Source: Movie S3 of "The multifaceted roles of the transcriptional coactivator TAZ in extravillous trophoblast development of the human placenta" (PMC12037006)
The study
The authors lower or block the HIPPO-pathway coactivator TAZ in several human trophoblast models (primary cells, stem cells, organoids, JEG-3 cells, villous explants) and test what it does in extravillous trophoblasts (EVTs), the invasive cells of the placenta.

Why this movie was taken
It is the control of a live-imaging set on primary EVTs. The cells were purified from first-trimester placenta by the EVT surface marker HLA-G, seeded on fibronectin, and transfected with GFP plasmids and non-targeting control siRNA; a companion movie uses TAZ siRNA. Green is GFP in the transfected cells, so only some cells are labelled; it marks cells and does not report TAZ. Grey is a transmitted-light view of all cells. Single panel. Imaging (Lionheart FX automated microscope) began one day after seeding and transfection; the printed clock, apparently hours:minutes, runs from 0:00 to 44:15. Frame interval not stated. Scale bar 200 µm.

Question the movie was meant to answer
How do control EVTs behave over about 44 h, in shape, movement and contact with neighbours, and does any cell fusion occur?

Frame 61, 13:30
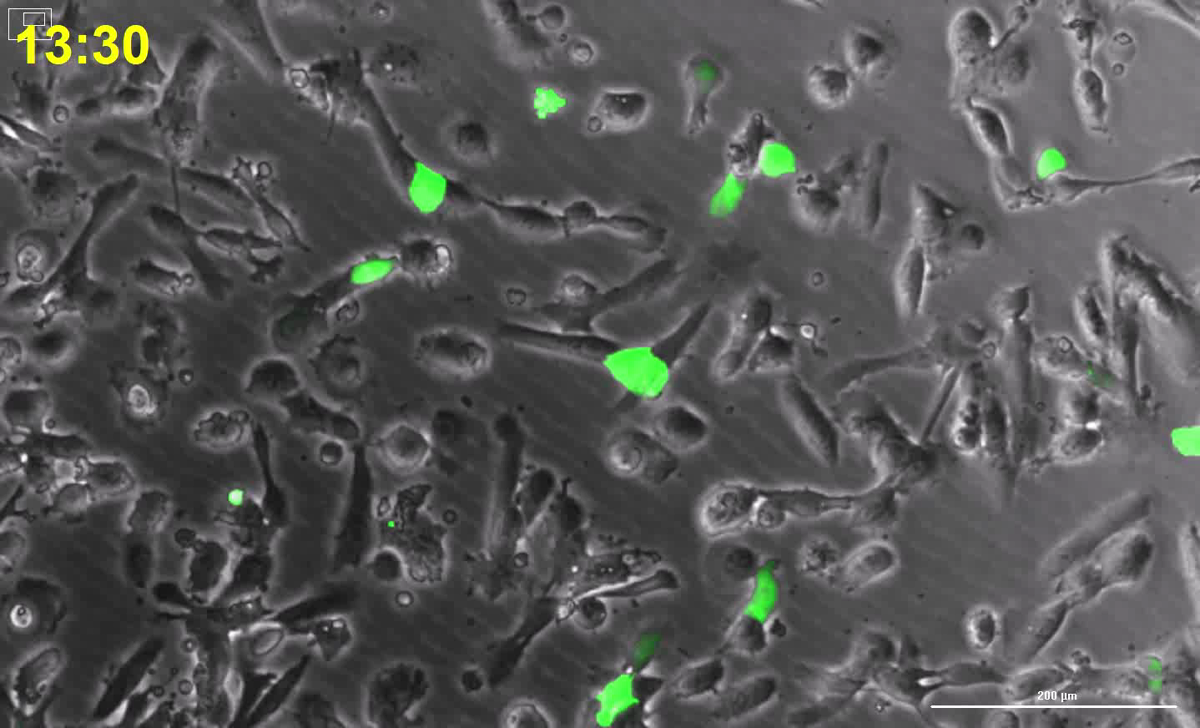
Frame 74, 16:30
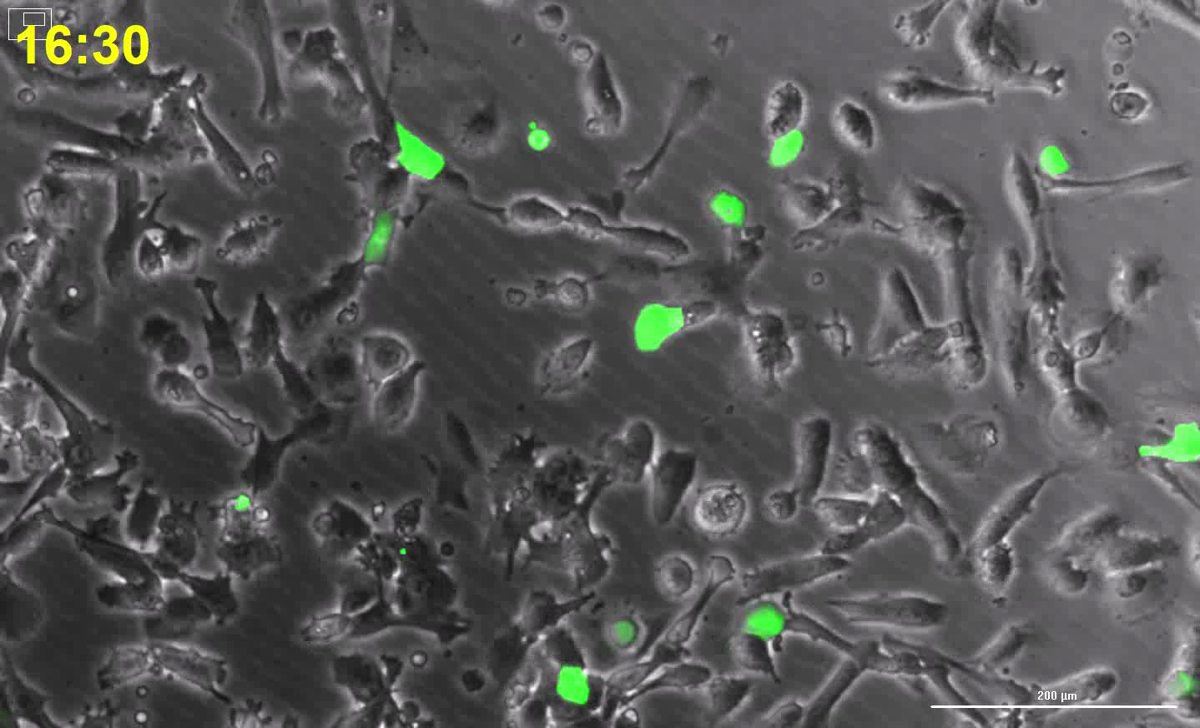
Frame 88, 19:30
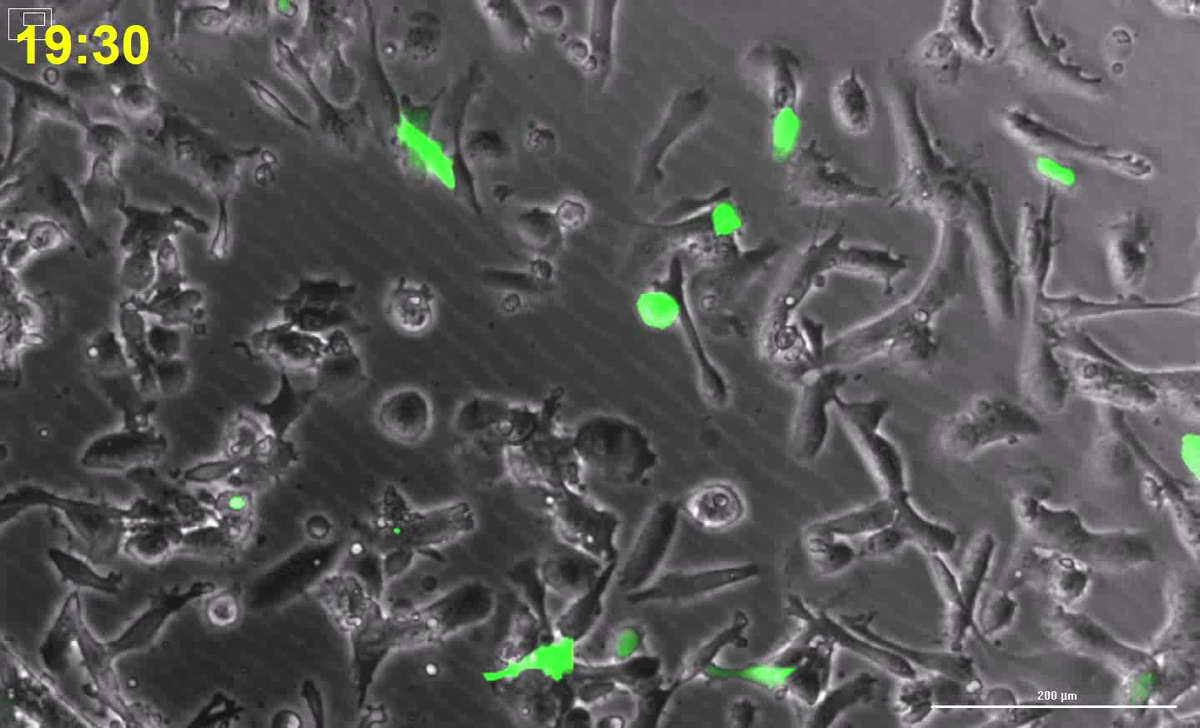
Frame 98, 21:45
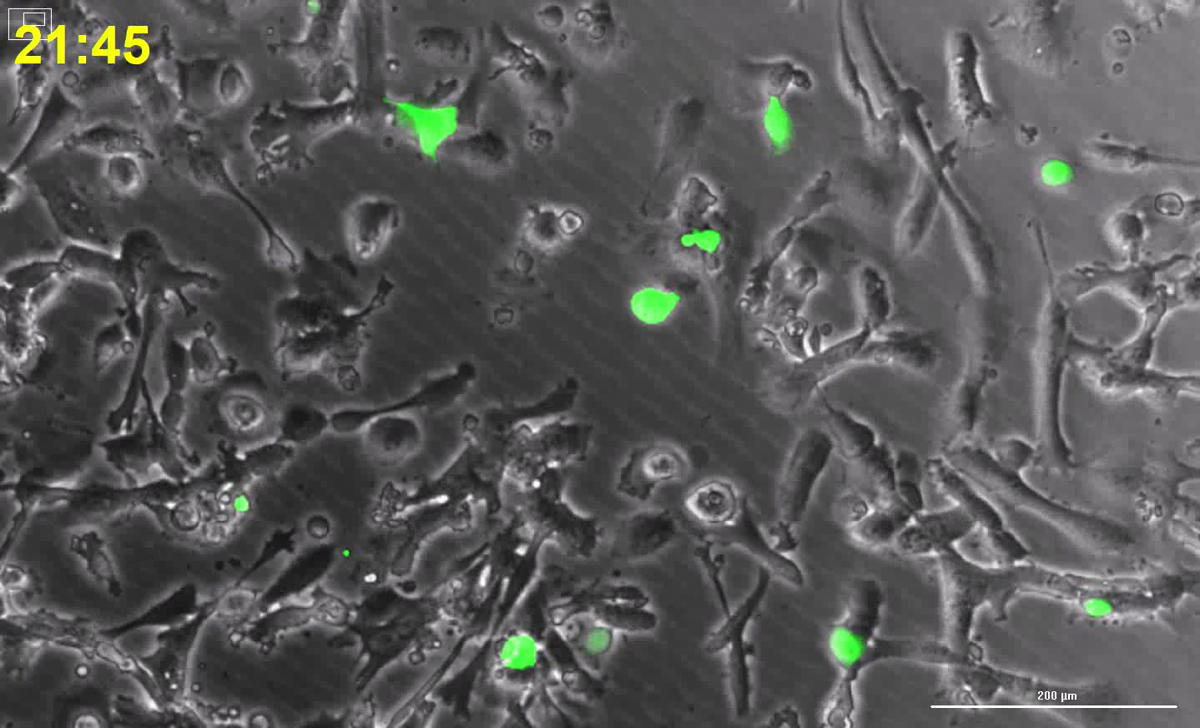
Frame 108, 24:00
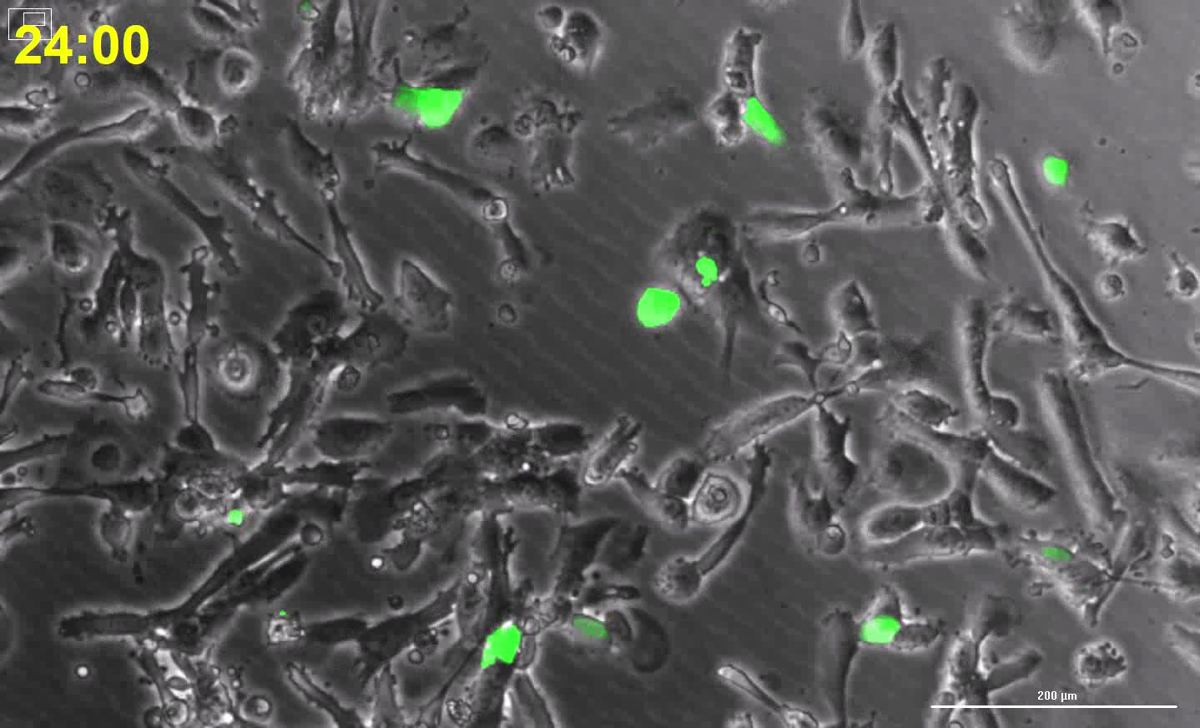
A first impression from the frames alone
The late hub appears to grow from an aggregate present by 13:30-16:30, about a day before compaction. Seen: a rough cluster with ragged edges and bright specks lies below the central GFP cell by 13:30-16:30. A cluster is present in this area in later frames, gains debris and attached spindles, and the hub of 40:30 forms there. My notes dated the dense cluster to about 30:00, which now looks too late. Inference: the hub may be nucleated by an early sticky aggregate, dead cells or trapped matrix, and need not arise from a late culture-wide change in contractility. Cluster membership changes, so continuity is likely but unproven.

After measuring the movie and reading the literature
Early cell clump contributes to one late hub
In one movie a clump of placental cells sits where a dense hub forms a day later, but at least one marker from another clump also joined that hub, and in a second control movie crowded spots at 16 to 24 hours did not predict where late clusters formed.

What is untested comes first. No death, adhesion or force marker was imaged, there is one primary-EVT field, and hubs in the other control movie were not tracked cell by cell. The cause of the hub is therefore open.

The first reader proposed that a late star-shaped hub grew from a rough aggregate present by 13:30-16:30, perhaps nucleated by sticky or dead material. The aggregate is there: a ragged group below the central GFP cell, traceable by eye to a few touching round cells from about 5 h. A texture path back from the hub ends in this place, moving 15 px net in 27 h; 1 of 60 random starts gave as dense a path, and 24 of 25 forward paths from the aggregate reach the hub. Yet the spot is ordinary in density at 13:30 and stands out only from about 18 h, two of four other tracker settings made detours, and the null was not matched for density.

The material was exchanged, at least in part. Of two GFP-positive specks followed, one travelled about 200 µm from a separate cluster to the hub's edge between 25:30 and 31:30, and one in a neighbouring cluster moved away. The first may have split, and identity rests on nearest position. This is one hub, so it shows that the hub had more than one source, not that all hubs do.

Movie S1, control stem-cell-derived EVTs, gives 32 late dense peaks. Crowding at 16-24 h does not predict them: correlation is 0.04-0.05 and nearest-peak distance is no better than chance (p = 0.15 and 0.41). Evidence the other way is weak but present: correlation of 0.15-0.23 at 0-8 h, a borderline peak test at 8 h (p = 0.058), and hub sites ranking slightly above average at 8-24 h. The same measure finds persistence in TAZ-siRNA Movie S2 (0.40-0.48), so it can detect it. S1 patchiness climbs from about 16 h, but in S3 gaps reopen only after about 27-30 h, so a later culture-wide change is not ruled out there.

The paper shows the hub in Fig. S5F and the networked control in Fig. S4G, but the passages read discuss motility and fusion only. Gap opening and cluster fusion on fibronectin are known from smooth muscle cells.

The early clump is confirmed, its role as nucleus is not supported, and merging is the likeliest reading of this one hub. The contrast between S1 and S2 rests on one field each.

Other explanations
1. Nucleation by an early sticky aggregate of live cells (about 25%). For: it lies where the hub forms; 24 of 25 forward paths end there; weak early correlations in S1. Against: ordinary density at 13:30; S1 peaks at 16 and 24 h do not predict 32 hubs; one hub.

2. Nucleation by dead cells, debris or trapped matrix (about 5%). For: bright specks and granular material sit in the cluster. Against: members look spread and protruding (by eye); bright-speck density in S1 correlates 0.05-0.10 with the final map at 0-24 h (0.18 at 32 h; no speck-specific null run); granular material seems to increase late (by eye). No death marker, so not excluded.

3. A late culture-wide change in contractility (about 10%). For: S3 gaps reopen only after about 27-30 h, and S3 map correlation rises only from 30 h. Against: S1 patchiness climbs from about 16 h. Compatible with merging; force untested.

4. Artefact of drift, compression or repeats: unlikely, since shifts are at most 6 px and 60 time points are resolved.

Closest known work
Nearest opened: PMC10008632 (by passages): smooth muscle cells on fibronectin-coated surfaces form clusters by contractile hole opening and retraction, and touching clusters sometimes fuse; hole sites relate to local density fluctuations. Same: gaps open and clusters merge on fibronectin. Differs: muscle cells in confluent sheets. Left as new: only that one primary-EVT hub received material from a separate cluster, and that S1 hub sites are not predicted at 16-24 h.

PMC12037006 (source, opened by passages): same movies; motility and fusion reported, hub shown in a still, not analysed.

PMC3422298 (opened by passages): motility as well as adhesion governs aggregation; other cells and matrix.

PMC10807102 and PMC7387529 (abstract openings only): fibronectin and endothelial-like EVT behaviour; fusion of spheroids. Neither is a test of this finding.

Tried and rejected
A first back-track from an automatically chosen peak ran off to the left edge. Finer-scale forward following of early peaks mostly fell into one attractor at (323,369) (x,y), not the hub, and was not used; it is also a warning about the tracker. Optical flow was not attempted because of large 45-min displacements. In S1 weak 0-8 h correlations, perhaps from uneven seeding, disappear by 12-24 h. Cell-level tracking of S1 hubs and a speck-specific null were not run; only the submission call remained.

